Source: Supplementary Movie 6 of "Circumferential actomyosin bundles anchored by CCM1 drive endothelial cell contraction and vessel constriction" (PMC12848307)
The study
The authors image intersegmental vessels (ISVs), small trunk vessels, in living zebrafish embryos from 2 to 4 days post fertilisation (dpf). They ask how the number, shape and actin cytoskeleton of endothelial cells, which form the vessel wall, relate to vessel diameter.

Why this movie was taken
It is part of the basic description of actin in the endothelial cortex, in a venous ISV at 2 dpf with no treatment. Endothelial cells express EGFP-UCHD, which labels filamentous actin. In this line the paper takes bright, continuous signal at cell-cell contacts as junctional actin, and the usually weaker signal in the cell interior as cortical actin. The two panels appear to be the same view: left, inverted grey (darker means more actin); right, a colour intensity scale (dark blue low, white high). The clock runs from 00m00s to 19m00s over 20 frames, about 1 min apart. Scale bar 5 µm. Red arrows in some frames were added by the authors; their meaning is not stated.

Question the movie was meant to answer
How is actin arranged in the cortex and at the junctions over these minutes, and what do the cell boundaries do meanwhile?

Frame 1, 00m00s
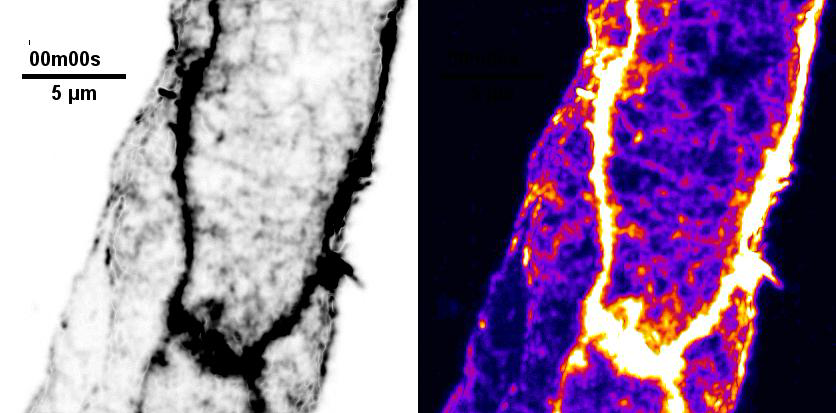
The wall of this venous intersegmental vessel is a single layer of endothelial cells wrapped around a blood-carrying lumen. EGFP-UCHD binds filamentous actin and shows two pools of it. At cell borders, actin is normally coupled through adaptor proteins to VE-cadherin adhesions, which hold the wall together while letting cells shift against one another. Beneath the membrane, a thin cortical network, generally tensed by myosin, helps a cell resist deformation by blood pressure. The movie asks how both pools are arranged and remodelled over 19 minutes without treatment.

At the start, one elongated cell dominates the view, about 7-8 µm wide between two continuous junctions that run along the vessel and converge at its lower tip, where it meets neighbouring cells. Junctional actin is far stronger than cortical actin and saturates the display, so differences along the brightest stretches cannot be read. It is broadest at the tip, perhaps because contacts overlap or are remodelling there. The cortex is a sparse, uneven mesh of short filaments and small foci, denser near the tip and junctions, with no prominent parallel bundles. Short actin-rich spikes project outward from the junction at the vessel edge, probably filopodia-like. A single frame cannot show whether any of this is moving.

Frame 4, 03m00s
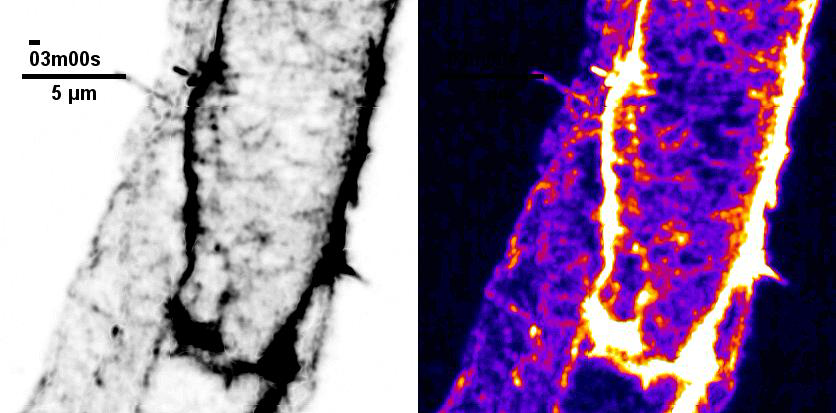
The cell borders remodel within minutes at the dominant cell's lower tip, while its two long side junctions stay continuous and nearly in place. The pointed tip becomes blunter: the meeting point with the junction continuing below shifts about 1-2 µm sideways, while the nearby spike cluster on the vessel edge barely moves, so drift is unlikely. By 02m00s the broad actin band has resolved into two dense corners joined by a thinner contact, and this arrangement persists at 03m00s. Probably actin assembles and contracts locally while adhesions slide or are rebuilt; overlapping junction-based lamellipodia, known from other zebrafish vessels, could also contribute.

The cortical mesh turns over faster. Fine transverse filaments stand out at 01m00s but cannot be followed into the next minute, suggesting rapid assembly and disassembly, although small focus changes could contribute. Near the upper junction, a thin filopodia-like protrusion reaches beyond the vessel edge at 02m00s and is fainter by 03m00s.

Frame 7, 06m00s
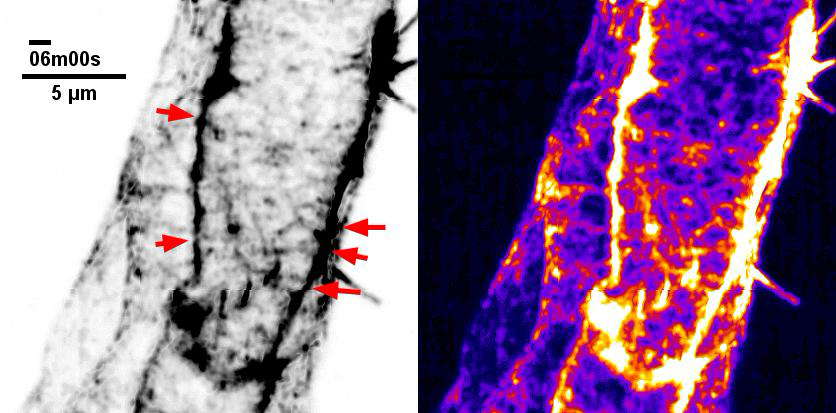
Fine circumferential actin filaments assemble across the dominant cell and largely disperse within two minutes. At 04m00s several thin, gently bowed strands cross its width, and arrows point to where they meet the two side junctions. At 05m00s shorter sets still reach the junctions, but by 06m00s mesh and foci without clear alignment predominate. Strands placed around the vessel could resist widening if tensed, but tension is not shown.

The tip keeps remodelling. By 05m00s the corner nearer the neighbouring cell has opened into a loop with an actin finger extending into the cell. By 06m00s it has broken into dense clumps, with short, thick actin rods lying roughly lengthwise above them. The adjoining side junction seems to separate from the clumps, although an image seam crosses there, so the gap does not show that adhesion is lost. Contraction or junction-based lamellipodia could each redistribute this actin.

At the vessel edge, one filopodia-like spike roughly doubles in length to about 2.5-3 µm, and a second cluster forms higher up.

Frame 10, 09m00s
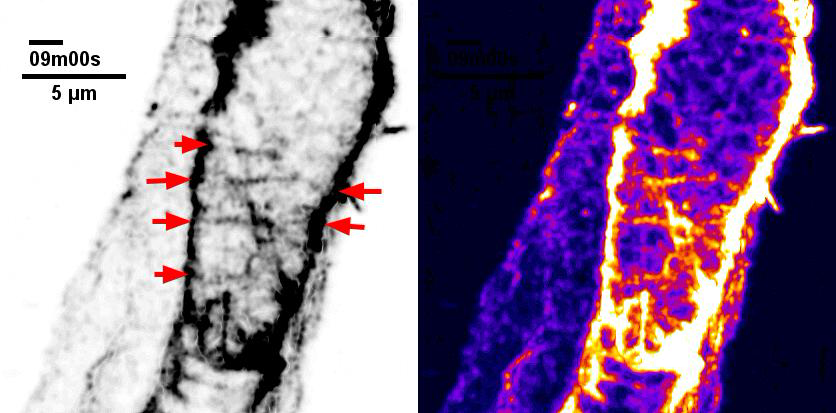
The dominant cell's cortex again gathers part of its mesh into transverse actin cables that reach the side junction. At 07m00s the order is the opposite, with a beaded strand running lengthwise. By 08m00s a clumpy cable crosses from the side junction toward the cell centre, and by 09m00s several thinner, roughly parallel filaments lie across the cell, some meeting that junction. Cortical actin here, about level with the adjoining neighbour's at the start, is now about twice as strong, although the neighbour has also dimmed. Circumferential cables could resist widening and pull on the contacts if myosin tenses them; neither is shown here.

Higher on the same junction, actin swells at 07m00s into a dense sheet about 2 µm wide that reaches into the cell. The beaded strand continues the line of its inner edge, so both may mark an overlap between the two cells, perhaps a junction-based lamellipodium. By 08m00s the sheet's lower part has shrunk to about half that width.

At the tip, clumps give way to lengthwise rods above a thin cross-contact. The side junction again reaches the tip by 08m00s, arguing against lasting detachment. The long edge spike has shortened to a stub by 07m00s.

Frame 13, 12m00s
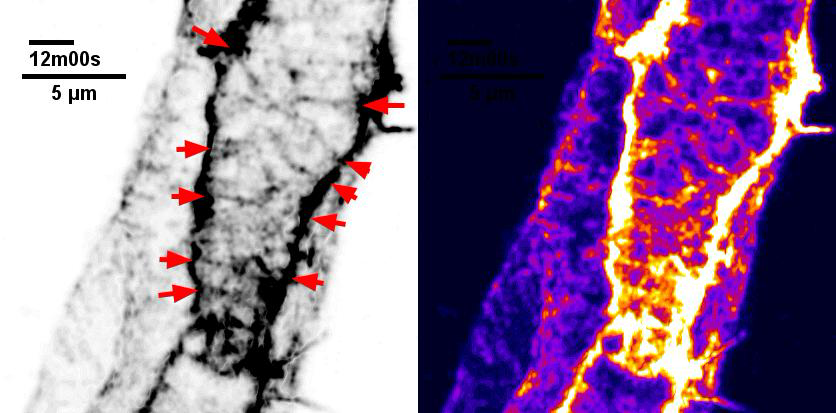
The dominant cell narrows faster while its cortex is rich in actin. Its mid-width had fallen slowly, from about 7.7 to 6.5 µm by 09m00s; it now drops to about 5.2 µm by 12m00s, mostly by 11m00s, as one side junction bends inward and more of the adjoining neighbour appears beside it. The neighbour on the other side loses no visible width, so vessel rotation alone would not explain this. Cortical actin stays about twice as strong as in that neighbour, densest toward the tip, so contractile pull is plausible; the neighbour's advance could also contribute.

The cortical cables are short-lived but re-form. The transverse set breaks into foci and thick hooked clumps by 10m00s. At 11m00s new parallel filaments run inward from a thickened patch of the opposite junction, while oblique cables reach the narrowing border near the tip. By 12m00s fine, mainly transverse filaments cross the upper cell as an open network. Many arrows sit where filaments meet junctions, perhaps marking cortex-junction links.

The tip's rods give way to a dense, clumpy meshwork. Filopodia-like spikes lengthen and cluster at the upper vessel edge from 10m00s, and others emerge beside the tip by 11m00s.

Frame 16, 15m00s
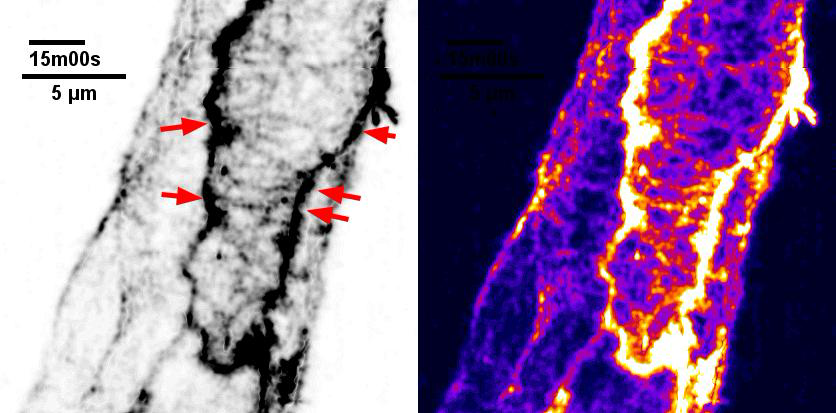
The dominant cell's circumferential cortical actin assembles, falls apart and re-forms within three minutes. By 13m00s closely spaced parallel filaments span the cell from junction to junction, the strongest circumferential alignment so far, with two short, dense rods among them. At 14m00s foci and irregular mesh replace most of this array, but by 15m00s thinner transverse filaments again cross mid-cell. Similar sets stood out at 01m00s, 04m00s, 09m00s and 11m00s, suggesting repeated assembly, though one-minute sampling cannot establish a rhythm.

The latest filaments run between clumpy, inward-bulging patches of one side junction and a new angular step in the other. The cell has narrowed there by about a further 1 µm since 12m00s, to about 4-4.5 µm. Both neighbours now expose more surface, which rotation alone would not produce. Cortical actin is strongest relative to the adjoining neighbour at 14m00s, nearly threefold, and is already weaker by 15m00s. Probably cortical tension helps draw the borders together, but the neighbours' advance could contribute.

At the tip, the internal meshwork thins and actin concentrates along a rounded contact, while a dense corner persists. The long upper-edge spike is replaced by short, branched protrusions.

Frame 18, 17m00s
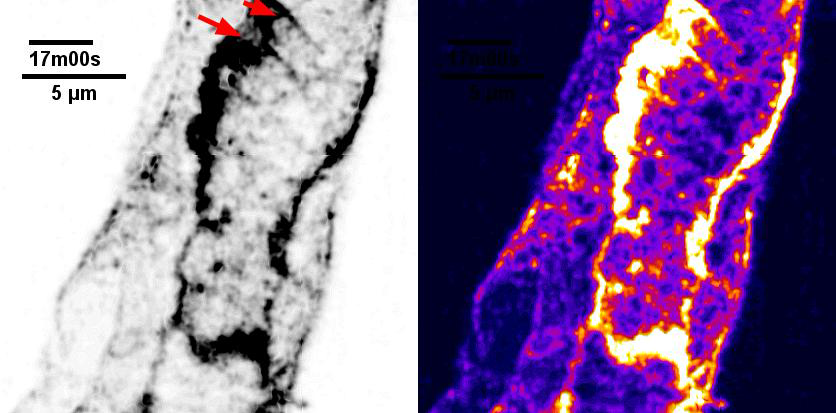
The dominant cell's cortical actin falls back and its circumferential array disassembles, while actin builds up at one of its side junctions. At 16m00s a few fine transverse filaments still link the two borders mid-cell, but by 17m00s mostly irregular mesh and foci remain, and the cortical signal is again only slightly above the adjoining neighbour's, as it was at the start. The cell stays about 4-4.5 µm wide there, so losing the visible cables does not quickly reverse the narrowing; remodelled adhesions or the neighbours' position may hold it.

Higher up, the side junction facing the larger neighbour sends a thick actin finger roughly 2 µm into the cell at 16m00s. By 17m00s this finger is no longer distinct, and the junction is a broad, ragged band with oblique filaments fanning from its upper end. Membrane overlap, perhaps a junction-based lamellipodium, is likely, though bundled cortical cables could contribute.

The opposite border's angular step smooths into an oblique line, consistent with easing local pull. At the tip, actin condenses into a thick cross-contact as the adjoining border thins. The branched edge protrusions disappear by 17m00s.

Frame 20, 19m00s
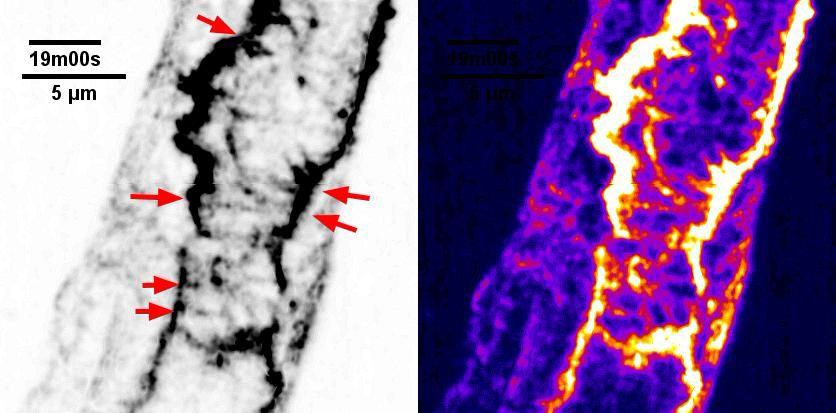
The dominant cell's side junction throws out and largely withdraws an actin-rich flap within two minutes, while circumferential cables re-form at its waist. At 18m00s the ragged band facing the larger neighbour roughly doubles in width to about 3 µm, with tapered tips pointing into the cell. By 19m00s it has shrunk to a serrated junction, leaving a lengthwise strand just inside. This resembles the briefer sheet at the same border at 07m00s. The shape and quick reversal favour a junction-based lamellipodium over bundled cables, though which cell makes it cannot be told; in another zebrafish vessel such protrusions last a median of 6 minutes [PMC6119192].

Fine transverse filaments appear below the waist at 18m00s. By 19m00s a denser parallel set spans the waist, where the opposite junction thickens and sends short spikes inward, and arrows mark both ends. Cortical actin strengthens again relative to the adjoining neighbour. The cell remains about 4-5 µm wide, so the new array may help hold its shape rather than narrow it further.

At the tip, a dense wedge thins into a clumpy cross-contact. Below the waist, one junction steps sideways and by 19m00s is very faint for about 0.5 µm; actin alone cannot show whether adhesion is lost there.

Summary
Endothelial cells line this vessel as a single thin layer, held together by actin-rich junctions and stiffened by a sparse cortical network. Over 19 minutes the two pools changed differently. Junctional actin remained the stronger pool and largely continuous, while individual cortical filaments and foci rarely persisted between one-minute frames. Circumferential filaments or cables nevertheless formed repeatedly in the dominant cell, clearest at 01m, 04m, 08–09m, 11–13m, 15m and 19m, with mesh, foci or lengthwise strands in between. Overall cortical actin in this cell also rose, from about level with the adjoining neighbour's to two to three times as strong at 09–15m, then fell back by 16–17m.

The cell's borders were reshaped without clear lasting detachment. Its pointed lower tip blunted by 03m, broke into clumps at 06m and ended as a flatter cross-contact. The mid-cell narrowed slowly from about 7.7 to 6.5 µm by 09m, then faster to about 4.3 µm by 15m as one side border bent inward, and stayed at 4–5 µm. The other border swelled into actin-rich sheets at 07m and, more widely, at 18m, each shrinking within about a minute. Filopodia-like spikes came and went at the vessel edge. Myosin tension probably contributes, but was not measured.

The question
The movie answers this partly. The arrangement is clear: strong junctional bands enclose a weaker cortical mesh (00m), which intermittently organises into transverse cables reaching the junctions (04m, 09m, 13m, 15m, 19m). The authors' caption calls these circumferential actin bundles connected to cell-cell junctions, and most arrows sit where such bundles end. The boundaries also clearly move: the tip is rebuilt (03–06m), one border bends inward (fastest 09–15m), and the other thickens, spreads and retracts (07–08m, 16–19m).

It does not show whether cables pull the borders, since neither tension nor adhesion proteins are visible. One-minute sampling cannot follow single filaments, saturation hides differences within junctions, and image seams or faint actin make some gaps unreliable. It covers one untreated vessel segment.

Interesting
1. The dominant cell loses about 40% of its mid-width while the vessel's outline there narrows by about a tenth at most, and neighbours on both sides expose more surface. Cells may trade wall area with little change in calibre. Confidence is moderate: rotation alone would shrink one neighbour, but this is a projected view and the outer edges are faint. Three-dimensional imaging with a junction marker, a lumen dye and single-cell labels would test it.

2. The fastest narrowing coincides with the highest cortical actin and the strongest circumferential alignment, and transverse cables often end at thickened or angular junction patches, notably at 15m and 19m. Cortex and junction may be mechanically coupled there. Confidence is moderate for the association and low for force, since one cell gives only a correlation. Another movie of this study shows myosin II on such a bundle in an arterial ISV, and the authors cut bundles with a laser there; the matching test is to cut cables in a venous ISV and measure junction recoil.

3. The sheets at 07m and 18m resemble junction-based lamellipodia, which have been seen with the same actin marker in the zebrafish dorsal aorta [PMC6119192]; here they would reshape contacts in a formed venous ISV. Confidence is moderate, although their cell of origin is unknown. Mosaic actin labelling with VE-cadherin and ZO-1 would identify it; acute Arp2/3 inhibition would test whether branched actin drives them.

